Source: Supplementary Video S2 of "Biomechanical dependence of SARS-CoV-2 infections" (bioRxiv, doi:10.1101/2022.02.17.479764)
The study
The authors expose cultured human cells to lentiviruses pseudotyped with the SARS-CoV-2 Spike protein. They use Calu-3 lung cells on surfaces of different stiffness or fibre density, and test whether these surroundings alter infection.

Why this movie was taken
It is one of four quality-control movies (S1-S4) of the virus preparations. The text cites S2 for control HEK 293T cells engineered to express human ACE-2, the receptor for Spike. The virus is probably the wild-type Spike version, but the file has no caption, so the strain and dose are unsure. Grey is transmitted light showing the cells. Green is the channel for ZsGreen, a fluorescent protein encoded by the RNA packaged in the virus; a cell makes it only after the virus enters and its gene is expressed. Single panel, field 1.70 x 1.27 mm, scale bar 300 µm. The printed clock runs from day 0, 0:00 to day 2, 22:24, about 2 h per frame; whether zero is the moment of virus addition is not stated.

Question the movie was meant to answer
Do these cells express the viral reporter, and if so, when, where and in how many cells?

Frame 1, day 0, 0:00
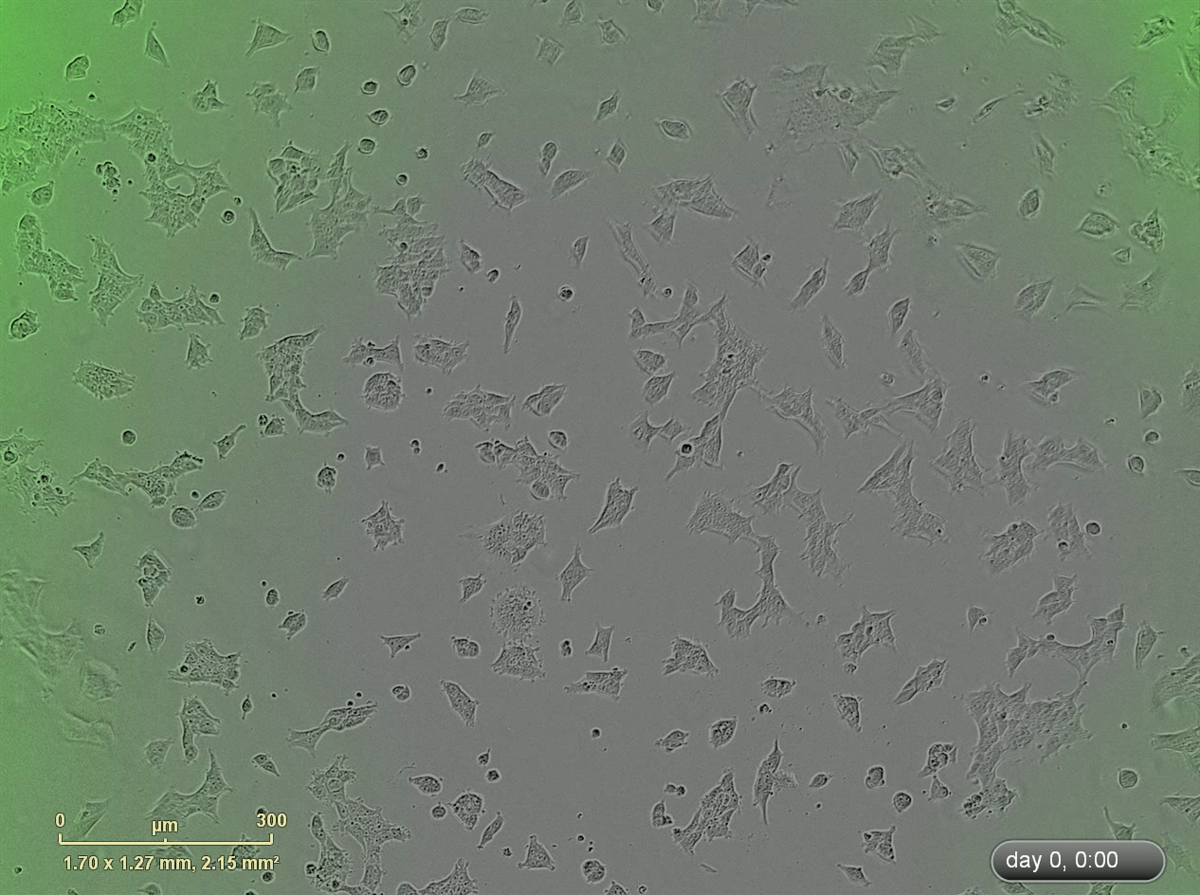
These HEK 293T cells carry human ACE-2, giving Spike on the pseudovirus a receptor to bind. From other work, Spike is cut by host proteases, in this line probably mostly cathepsins in endosomes, and the viral and cell membranes then fuse. The lentiviral core releases no ready-made fluorophore; its RNA must be reverse transcribed, the DNA usually integrated, and ZsGreen transcribed, translated and folded. A positive cell therefore reports the whole chain from entry to expression, typically with a delay of many hours to a day or more. Such vectors are normally replication-incompetent, so positive cells should increase through late expression and division, as daughters inherit an integrated gene, rather than through new rounds of infection.

At clock zero the culture is sparse but attached. Many cells have spread into angular shapes with short protrusions, alone or in small epithelial-like islands, with ample bare surface left for growth. Scattered rounded cells could be dividing, poorly attached or dying; one frame cannot separate these. No cell shows convincing ZsGreen of its own: the glow at the field's sides crosses cells and empty surface alike, so it is background. The cells are thus reporter-negative at this detection level, which does not exclude virus already bound or inside.

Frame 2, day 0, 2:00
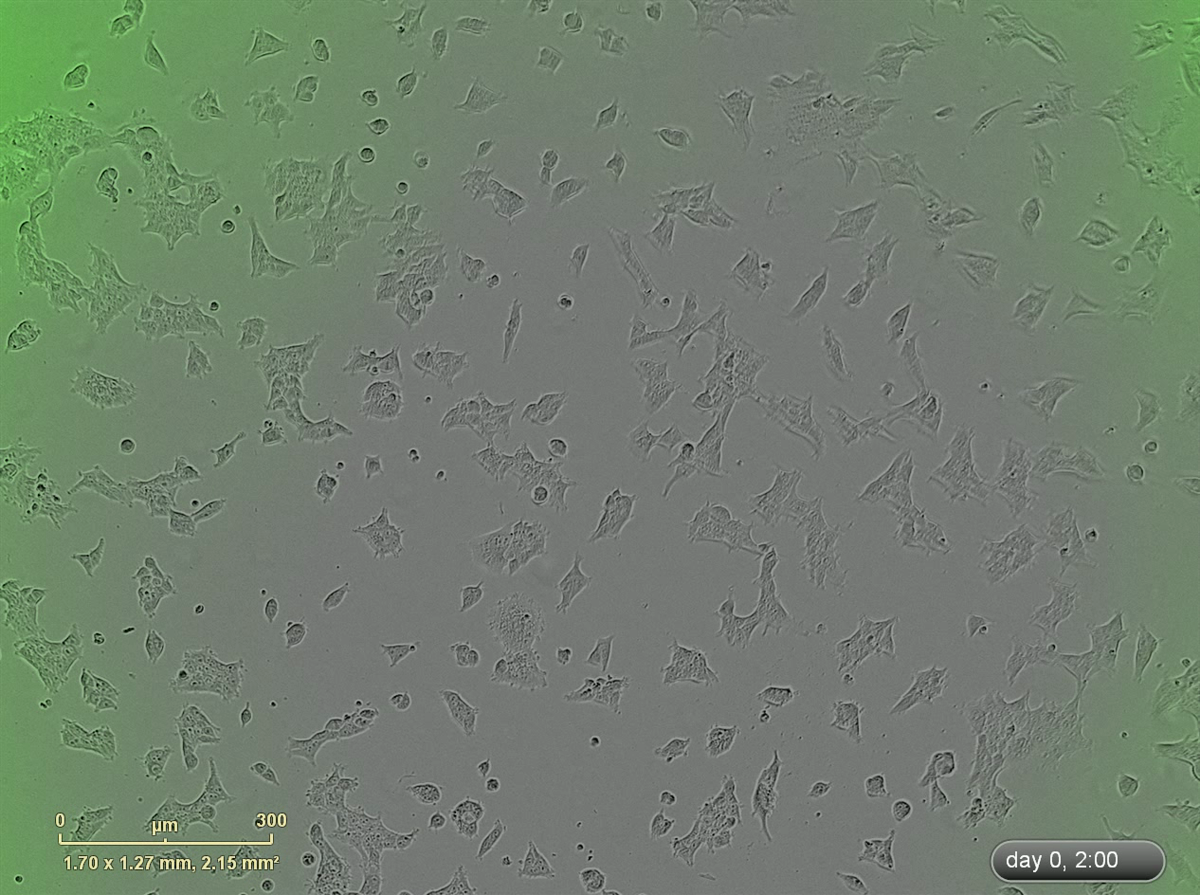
The cells are still settling and rearranging their contacts, and none yet makes detectable ZsGreen. Left of centre, a rounded cell beside a small island has flattened into an angular shape and now touches both the island and its spindle-shaped neighbour. That cell at least was alive and adherent; it was probably finishing attachment or respreading after mitosis, as actin-driven protrusions and new integrin adhesions pulled it flat. Near the left edge, another rounded cell now looks like a close pair, which could be a division, though the two-hour gap hides the cleavage itself. Other small round bodies have stayed round, so the rounded population is mixed. Most islands keep their places and only reshape their margins. The crisp cells at the lower left edge are not new arrivals; that area was out of focus before.

The glow still ignores cell outlines. If virus was added near clock zero, two hours suits binding and entry but is too short for reverse transcription and reporter synthesis, so this negative says nothing about infection.

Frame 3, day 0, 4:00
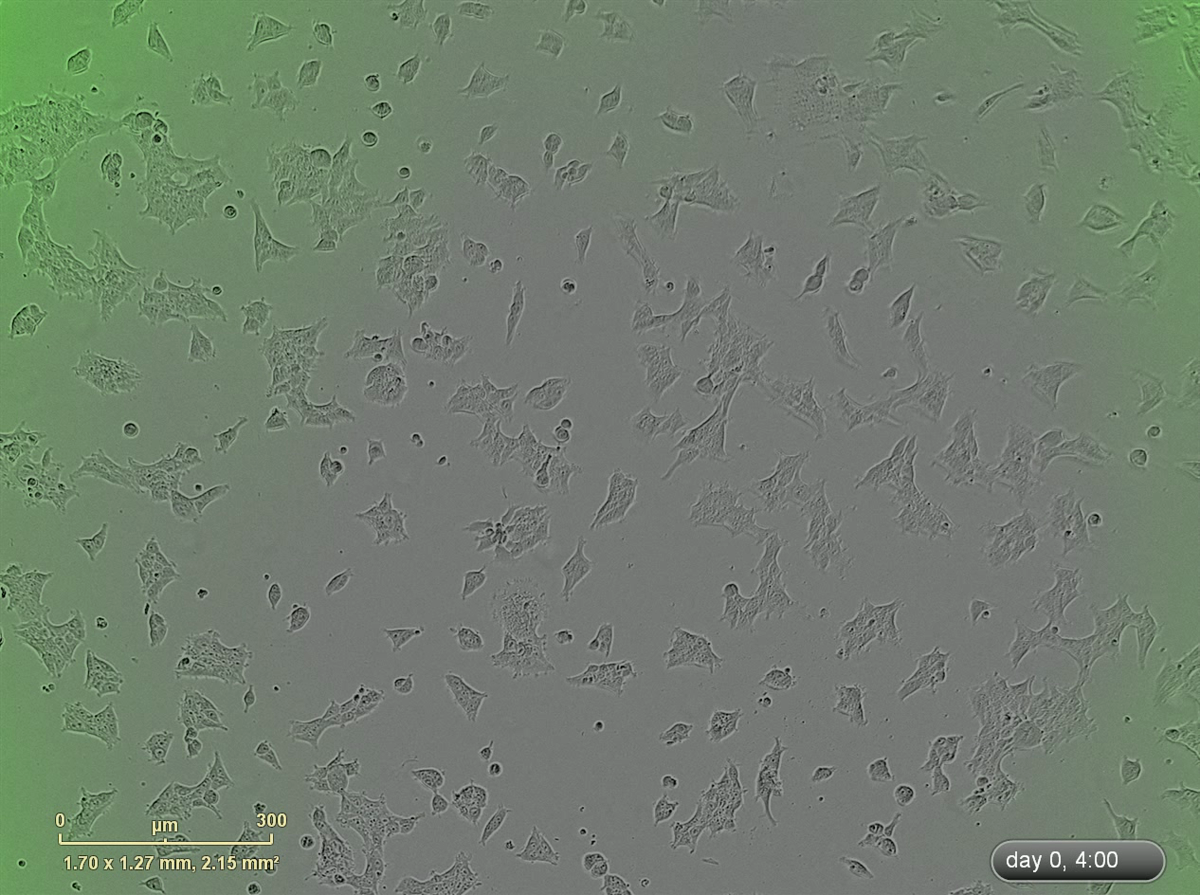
The islands are now cycling and knitting together. In the square island in the upper left, one cell has swollen into a smooth dome while staying among its flat neighbours, and similar domes have appeared in the island to its right and in a small cluster below. This is probably mitotic rounding, in which cortical actomyosin tension and osmotic pressure lift a cell as its adhesions loosen. Early death could look the same, and no cleavage is caught here. The suspected pair at the left edge is becoming angular, which fits daughters respreading and modestly supports the earlier division reading.

Nearby, island cells have spread inward and narrowed the bare gap between two arms, and below centre two neighbouring patches have joined. Several isolated small spheres remain unspread after four hours, so these are probably poorly attached or dead.

No cell makes detectable ZsGreen; the glow remains background. If virus was added near clock zero, reporter expression is still not expected.

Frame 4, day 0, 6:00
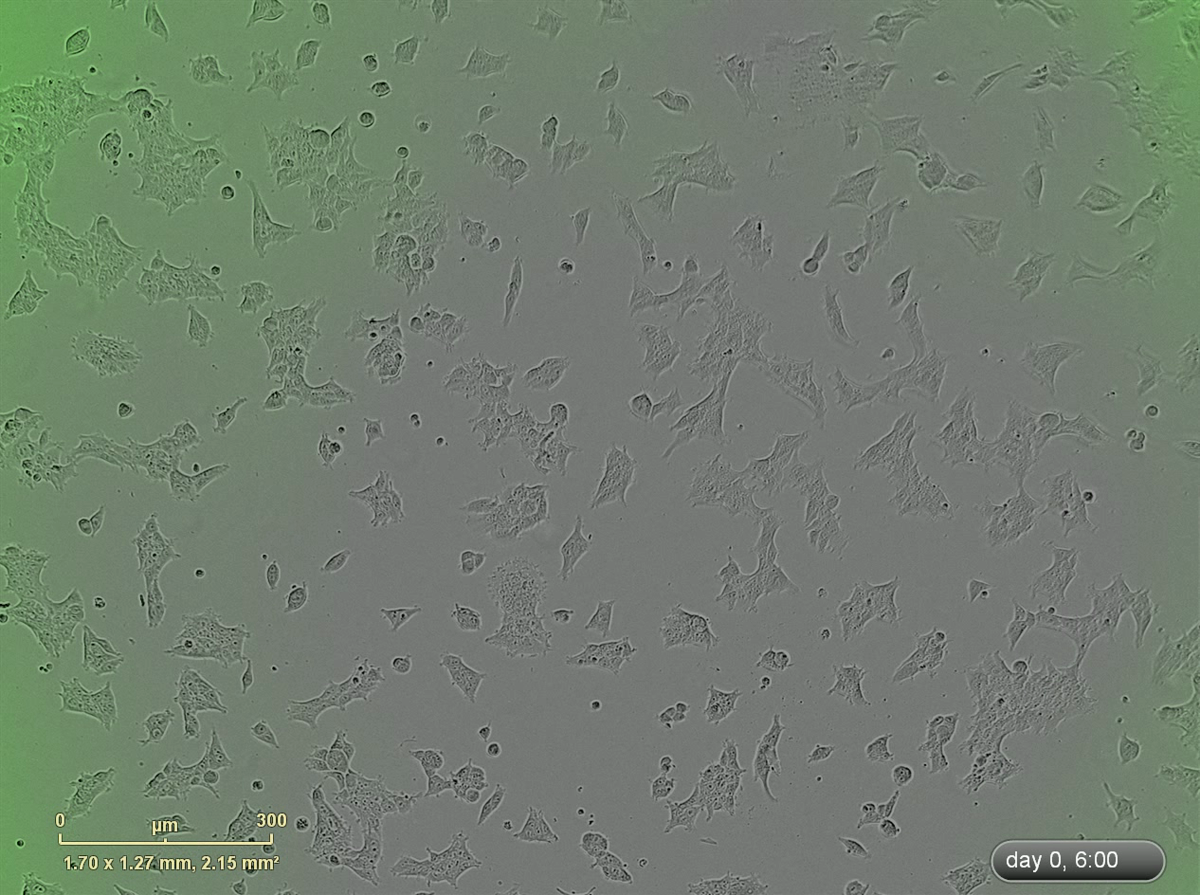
The islands are joining up while individual cells round and probably divide. Right of centre, a thin cellular bridge now links an island to the patch below it, and near the upper right two separate cells have met through a slender process. Actin-driven protrusions probably make first contact, with cadherin adhesions then stabilising it.

A smooth dome has newly risen in the large lower-right island, and another in a narrow island right of centre, consistent with mitotic rounding. Left of that large island, a single small cell now looks like two abutting halves, probably sister cells, though cleavage itself fell between frames.

Near the right edge, an isolated smooth sphere has become a cluster of about three lobes. Three lobes fit blebbing better than a simple two-way division, but blebs can be reversible in a living, poorly attached cell as well as a sign of death, and one frame cannot separate these. Other spheres remain unspread.

No cell makes detectable ZsGreen, and the glow still ignores cell outlines. Six hours would still be early for the reporter if virus went on near clock zero.

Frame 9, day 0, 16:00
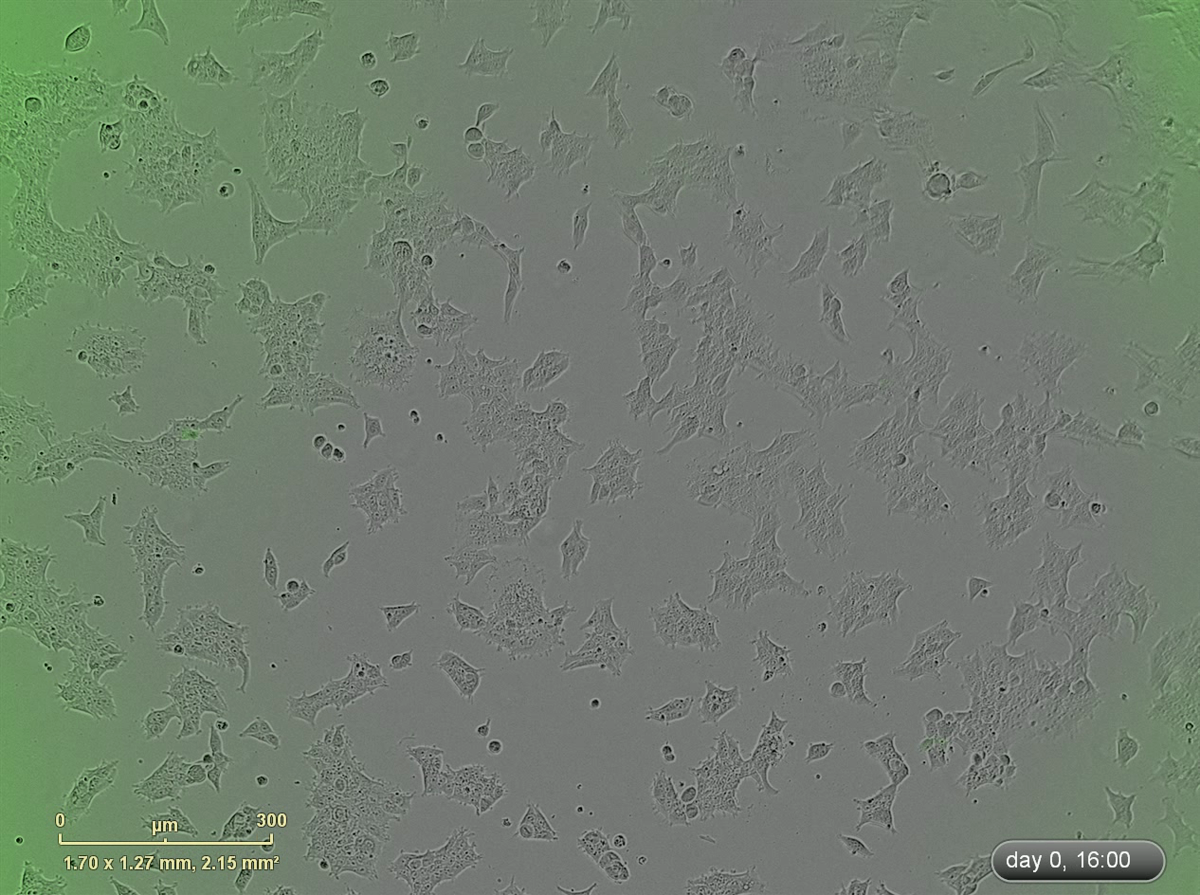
The first cells have now completed the route from viral entry to reporter expression. In the branched island at the left, one cell beside the small side arm carries a compact ZsGreen signal that follows the cell rather than the background glow. It was a faint speck at about 10:00, clearer by 12:00 to 14:00, and persists at 16:00. That gradual rise suits new synthesis from reverse-transcribed viral DNA better than ZsGreen carried in with the particles, though an autofluorescent dying cell is not excluded.

A second cell, at the left margin of the large lower-right island, followed within about two hours. It was faint at 12:00, compact and as bright as the first at 14:00, and by 16:00 its signal covers two dimmer neighbouring patches. It probably rounded and divided, sharing its reporter between daughters. Almost all other cells remain negative.

Meanwhile the islands have spread and merged. The domes in the square upper-left island have flattened back into the sheet, supporting mitotic rounding over death. The lobed cell near the right edge became a smooth sphere again by 8:00 and has now spread into an angular cell, so its lobes were reversible blebbing.

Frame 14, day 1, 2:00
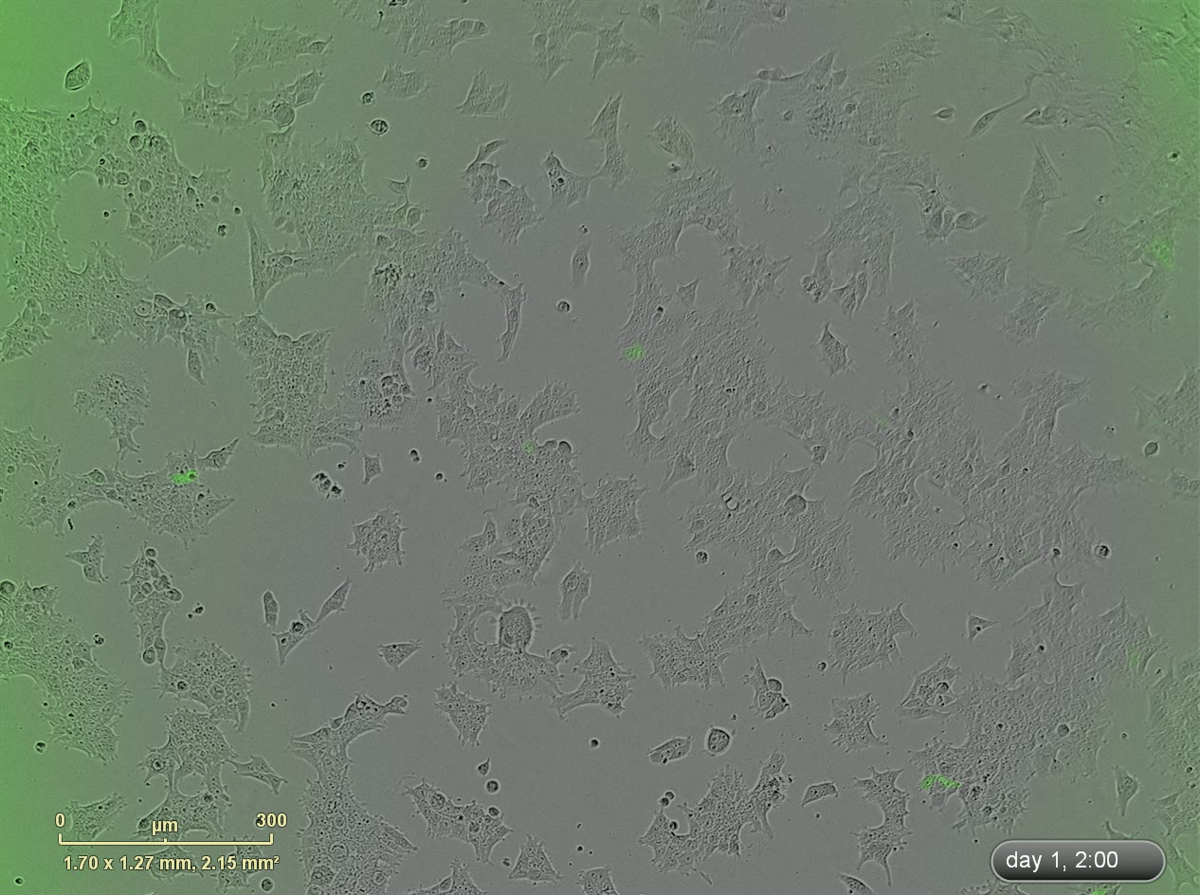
More cells are now reaching detectable ZsGreen, one at a time and in separate islands. The first positive cell keeps brightening in the branched island, its signal now broader and perhaps two-lobed, as if daughters share it. Its steady rise in an attached cell weakens the dying-cell alternative. The pair at the margin of the large lower-right island has also strengthened. In the network to the right, a cell became faintly positive at about 18:00, looked brighter while rounded at 20:00 to 22:00, then dimmed as it flattened. A cell on the left edge of the central network turned positive around 20:00, followed by fainter signals in the island left of it and probably near the right edge.

This scatter suggests independent entry events rather than spread between neighbours. The staggered onset probably reflects differences in entry time, reverse transcription, integration site and promoter output. Only a handful of cells are positive among hundreds, so low dose or inefficient entry is plausible.

The islands keep growing and joining. Below centre, a very large, granular, reporter-negative cell, flat and about 70 µm wide at the start, has drawn up into a smooth dome about 60 µm tall by 45 µm wide in the plane of the dish. No cleavage is visible, so this may be contraction of a giant cell or the start of mitosis.

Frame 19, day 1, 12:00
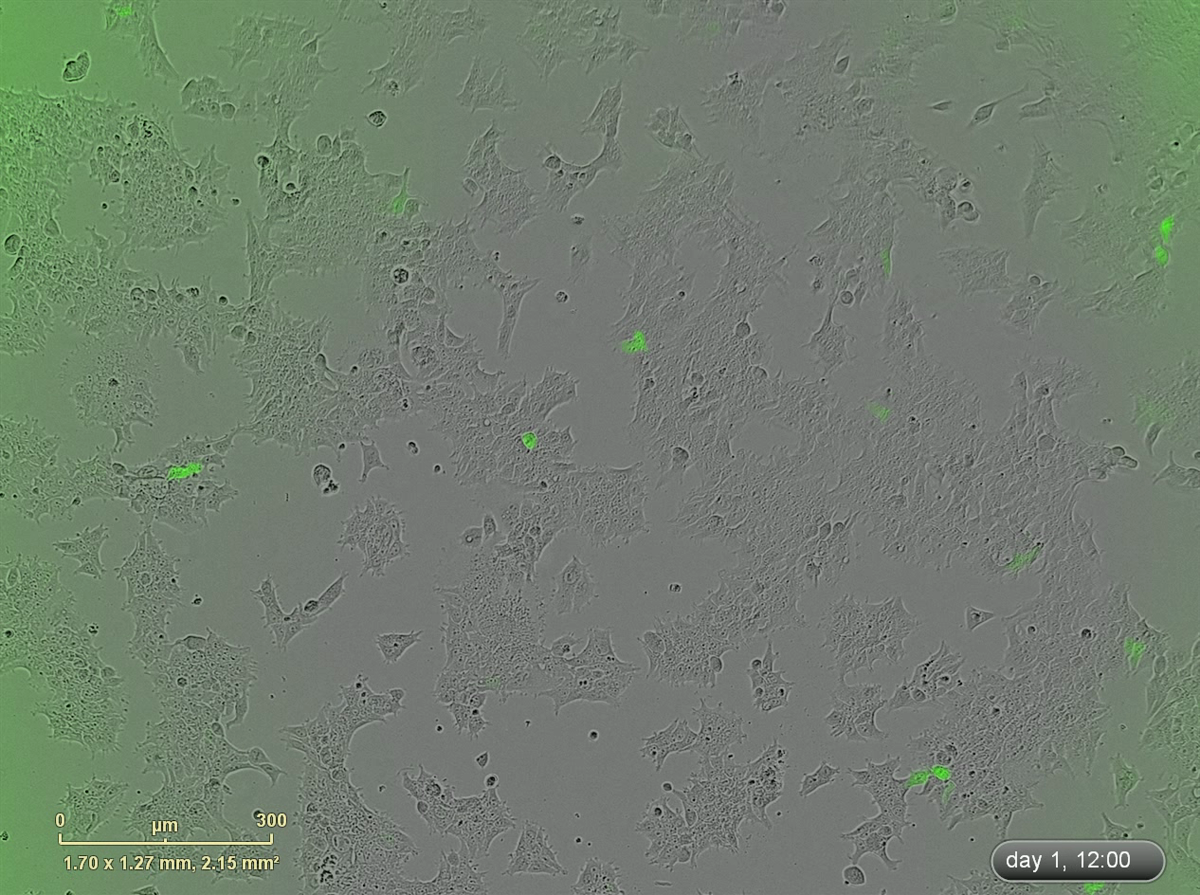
The positive cells are now accumulating ZsGreen while late starters keep joining them, bringing the field to roughly a dozen scattered sites. The first cell's signal in the branched island, the central network's left edge and the large lower-right island have all brightened steadily, as expected if a stable protein is made faster than it is lost or diluted by division. One network cell has stayed faint for ten hours, probably through a weak integration site or low copy number.

New signals have risen at the right margin of the upper-left island and in the right-hand network. Near the right edge, an earlier faint signal is now two bright neighbouring patches; sisters sharing one provirus would explain this without viral spread, but separate infections remain possible. The positive cell in the central-left island has become compact and brighter, perhaps by rounding.

Most cells remain negative as the sheet grows: the branched island's side arm has reached the island above it, and cells have filled the round gap in the lower-central island.

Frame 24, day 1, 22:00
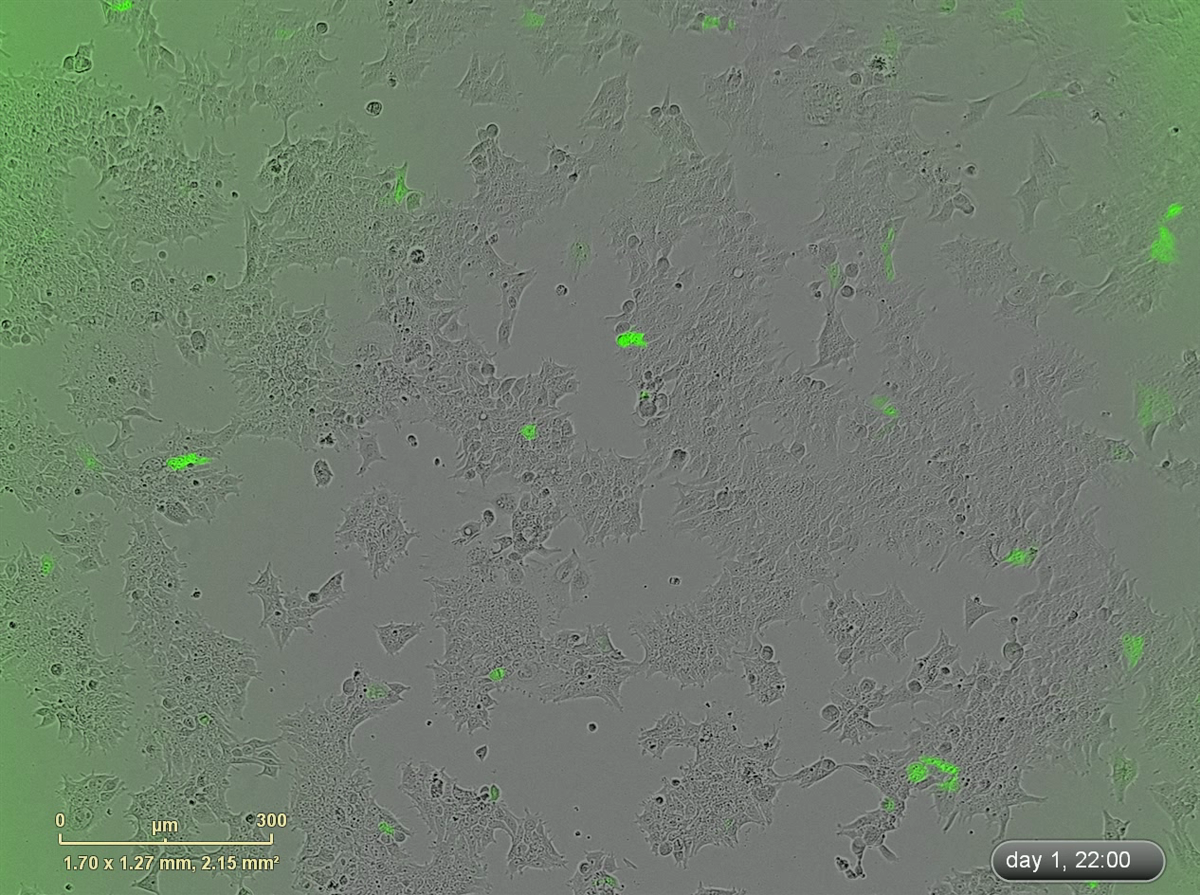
A second, larger wave of cells is now crossing the ZsGreen detection threshold, taking the field from about a dozen clear sites to about thirty. Faint signals have appeared in the islands along the bottom, at the left margin, along the top and in a small isolated island above the central network, mostly after 16:00 and away from the brightest cells. That pattern still suits independent, slow-maturing entry events better than neighbour-to-neighbour spread.

Early starters keep accumulating reporter, most clearly at the central network's left edge. In the lower-right island, two positive patches became a three-piece arc by 14:00. Its left-hand cell rounded at 16:00 and looked like two abutting bodies at 18:00, so it probably divided, and the arc's ZsGreen area has grown by more than half since 12:00. The arc is therefore probably a growing clone rather than a fused cell.

The faint right-hand network cell is now two neighbouring patches, perhaps daughters sharing a provirus. A third, initially very faint body appeared just below them at 16:00 to 18:00, more like a separate late starter. The compact central-left cell has broadened and dimmed with its total signal unchanged, supporting rounding rather than a synthesis burst.

Growth continues: the V-shaped cells at lower left have filled out into a small island. Most cells remain negative.

